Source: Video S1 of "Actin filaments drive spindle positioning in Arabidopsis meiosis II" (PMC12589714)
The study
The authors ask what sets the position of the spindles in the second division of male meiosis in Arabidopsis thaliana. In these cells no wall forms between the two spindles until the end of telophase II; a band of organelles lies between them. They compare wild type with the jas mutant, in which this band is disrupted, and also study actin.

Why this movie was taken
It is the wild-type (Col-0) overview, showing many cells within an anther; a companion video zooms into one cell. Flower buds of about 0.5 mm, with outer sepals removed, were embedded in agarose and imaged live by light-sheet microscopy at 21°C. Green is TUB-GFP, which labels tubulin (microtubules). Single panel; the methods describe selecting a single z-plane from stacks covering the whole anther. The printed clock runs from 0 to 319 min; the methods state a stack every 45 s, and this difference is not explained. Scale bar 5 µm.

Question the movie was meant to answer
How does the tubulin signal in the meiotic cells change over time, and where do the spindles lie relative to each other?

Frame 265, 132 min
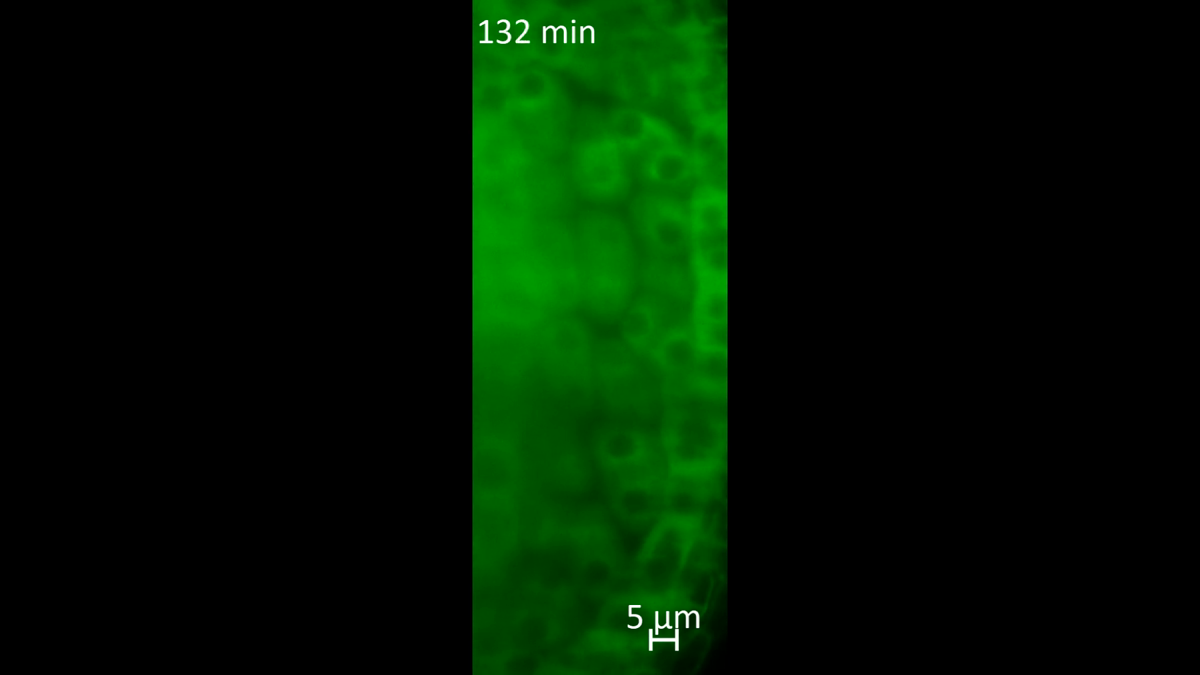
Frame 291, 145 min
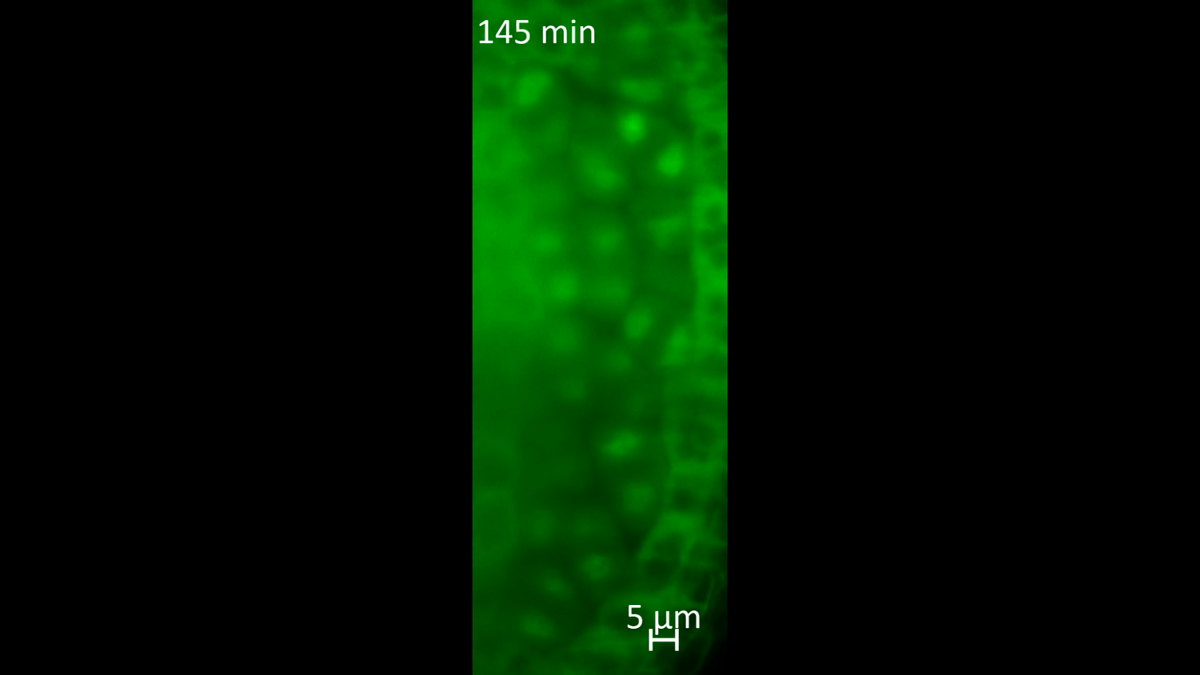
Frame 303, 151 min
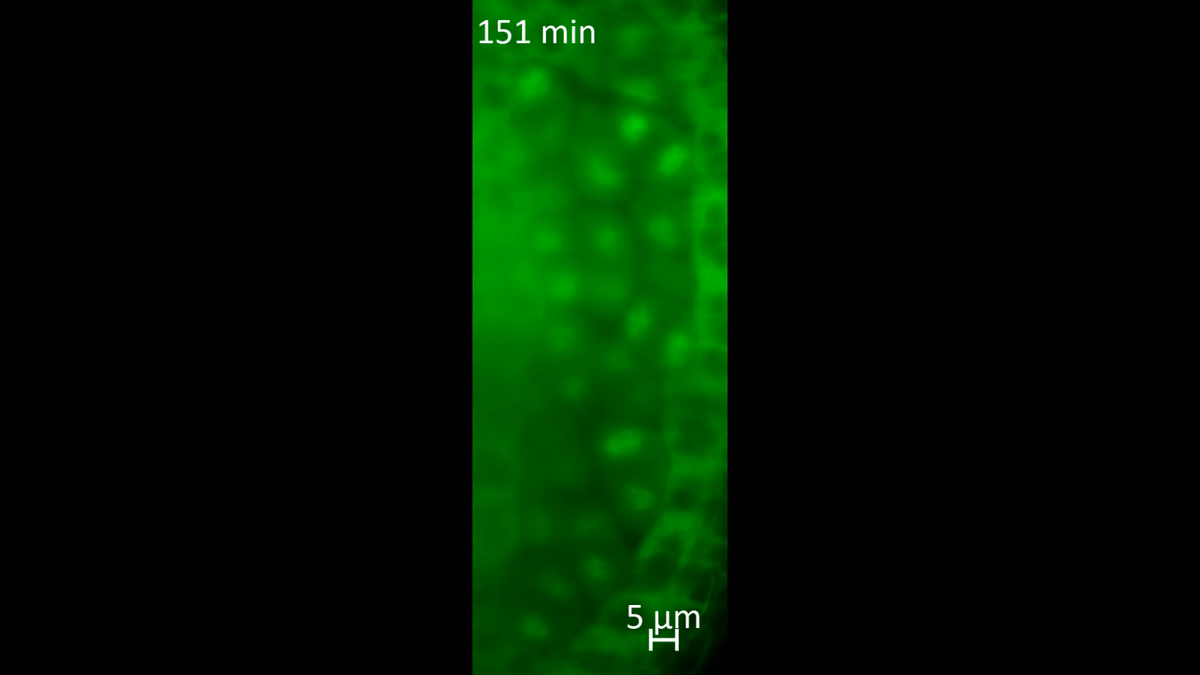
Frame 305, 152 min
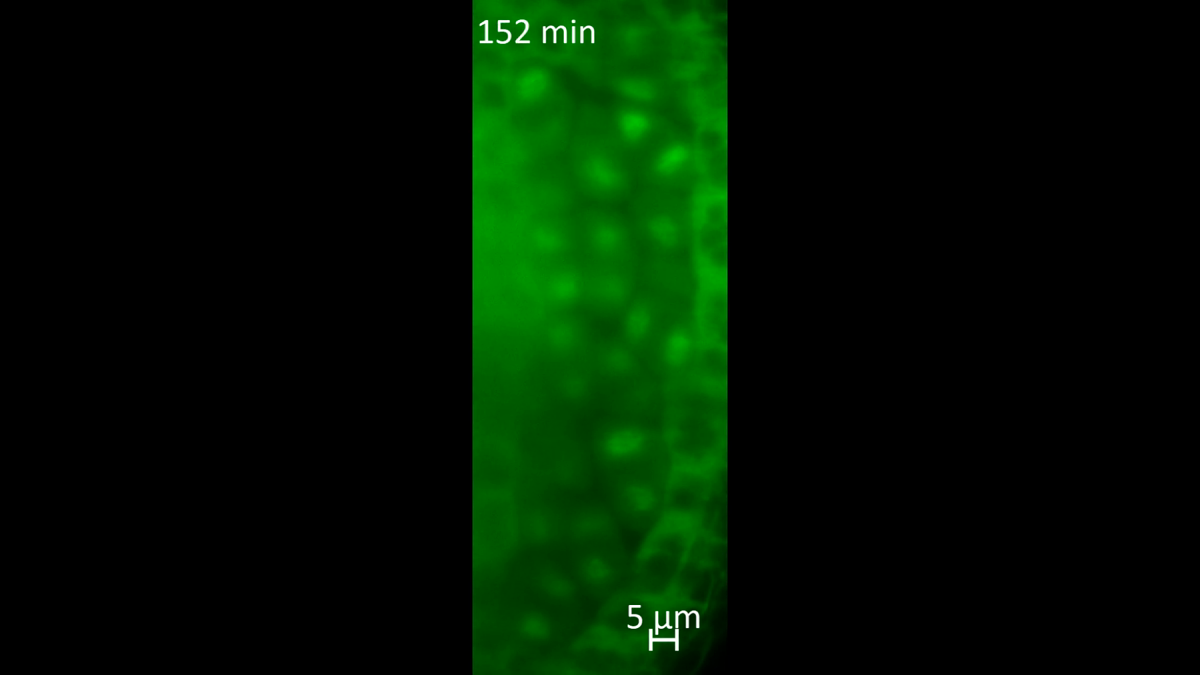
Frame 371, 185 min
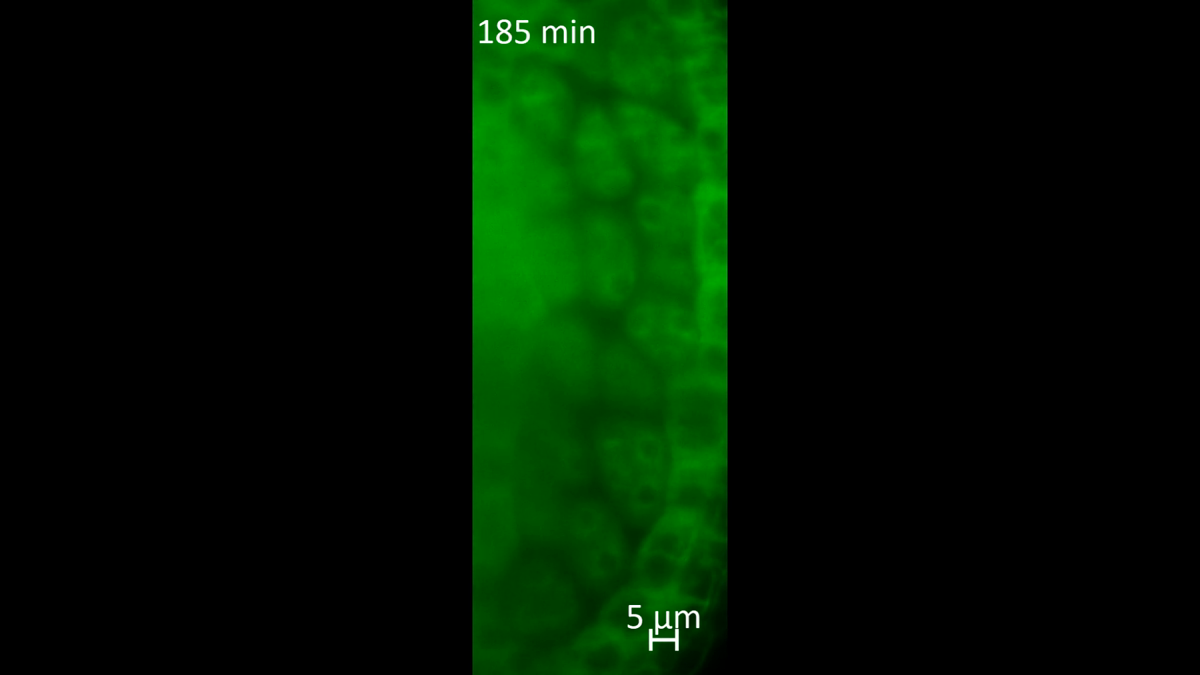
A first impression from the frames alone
Paired second-division arrays draw together across the lobe at anaphase II. Seen: sister arrays hold their spacing to about 164-166 min, then are clearly closer by 172-174 min. The upper flank pair goes from about 9.5 to 7 µm and the lower pair from about 11 to 7 µm. By eye, the mid-flank pair and some blurrier column and basal pairs also close between the 164 and 173 min frames. Pairs pointing in different directions all close, so a single tilt or focus shift is a weaker explanation. Inference: the spacing constraint (organelle band, or microtubules between spindles) may yield or compress at anaphase II. Alternatively, an elongating spindle in a round cell may be forced toward the middle, where the longest chord fits. The background presents the band as a spacer but does not predict inward movement.

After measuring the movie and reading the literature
Paired plant meiotic spindles close in at anaphase
In eight of eight tracked pairs in one normal Arabidopsis anther, the two second-division spindles kept a steady distance and then came about 30% closer within roughly eight minutes around anaphase, a late fall that the source paper already plots and calls slight.

The tests that would settle the cause could not be run: the movie has one plane, no organelle-band or actin marker, and cell outlines too faint to measure. No other movie gives an independent repeat: Video S2 appears to show one of the same cells, and tracking in the jas overview failed.

What is seen is clear. In Arabidopsis male meiosis two second-division spindles share one cytoplasm. I tracked eight sister pairs in this one wild-type anther. Their centres stay about 8-10 µm apart through metaphase II, then come 27-35% closer between about 165 and 173 min, in 8 of 8 pairs. Each pair's plateau scatter is only 0.15-0.34 µm. Both partners move inward in 8 of 8. Of 22 non-sister distances 15 rise and 7 fall, one by 1.94 µm, close to the smallest pair change; the anther wall is still. Pairs pointing in many directions close together, so drift or a shared tilt is unlikely.

The source paper already reports this. Its text gives 'a slight decrease at very late stages', citing this movie, and Fig. 1a plots the wild-type distance falling from about 5 to about 3.5 µm after some 22 relative minutes. My edge gaps, about 5-6 falling to 2-4 µm, agree. 'Slight' understates a fall of about 30%, but the plot shows it openly. Fig. S1 has no distances.

The cause is untested. The authors suggest changes in tubulin. In 7 of 8 pairs closing begins before the pair's mean tubulin peak drops, which argues against signal loss as the only trigger; pair G goes the other way, and one spindle of pair K-M dims as it closes. Between 35 and 66% of the closing also comes after 168 min, when midzones replace whole spindles, so that part may partly reflect a change in what is labelled.

The reader proposed that the band yields, or that lengthening spindles are forced to the wide middle of a round cell. Timing fits for in-plane spindles: Q1 goes from 5.0 to 8.2 µm and N1 from 6.0 to 8.4 as closing starts. But only 4 of 16 spindles measurably lengthen, and both spindles of pair C look shorter while they close. The others may be end-on or blurred, which is inference. An inward pull by actin, which the paper argues for in jas, would look the same.

Searches found no other live measurement of this spacing, and the passages read in three related papers had none. The main organelle-band paper (Brownfield 2015) was not found. Verdict: confirmed, already in the source paper, cause open.

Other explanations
1) Inward force from actin or between-spindle microtubules. For: the paper shows actin-dependent effects on meiotic products in jas and actin at spindles to anaphase II in WT. Against: no test of WT spindle distance; no actin marker here. About 33%. 2) Change in the labelled object (spindle to midzone, tubulin loss), the authors' 'dynamic changes in tubulin'. For: pair G dims first (1 of 8), K dims together with closing, and 35-66% of the closing occurs after frame 337, when midzones replace spindles. Against: 7 of 8 pairs close before mean dimming, and a symmetric midzone shares its spindle's centre. As main cause about 20%. 3) Shared tilt or focus shift. Against: axes 33-119°, 8 of 8 close, 15 of 22 neighbour distances rise, wall still. 3D not testable. About 4%. 4) Cell shrinkage. Outlines not measured. About 8%.

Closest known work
Nearest opened: PMC12589714, the source paper (same recording, same late fall plotted). Left as new: only the per-pair detail that closing precedes mean tubulin dimming in 7 of 8 pairs and that both partners move in 8 of 8. PMC2581889 (opened at passages): fixed WT and Atps1 spindles, orientation only. PMC6559805 (opened at passages): live Arabidopsis male meiosis at 3-15 min per frame; no spindle spacing in passages read. PMC5853252 (opened at passages): JAS in the organelle band; no spacing dynamics in passages read. PMC7012603 (abstract only): light-sheet method. Brownfield et al. 2015, the key band paper, did not come up in searches and was not read.

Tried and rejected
Elongation as a general trigger: a second-moment length test found it in only 4 of 16 spindles, so the claim is cut to in-plane spindles. Jas tracking failed for pairs L and M (merged) and B (jumped to spindle ends); no claim made. Video S2 two-object segmentation works only for frames 291-349, with jumps over 1 µm in single frames. First length measure (50% mask) split dim spindles, for example I after frame 333, and was replaced. Pair H frame 349 was a segmentation failure, outside the averaged frames. Intensity is peak over local background, so late values may be inflated by merging or rising background: P reads 1.35 at frame 337. 'Never dims' in a check means not below 92% for two successive kept frames up to 173 min. Pair identities for G, H and K-M are by eye. Chord length and 3D distance could not be tested.

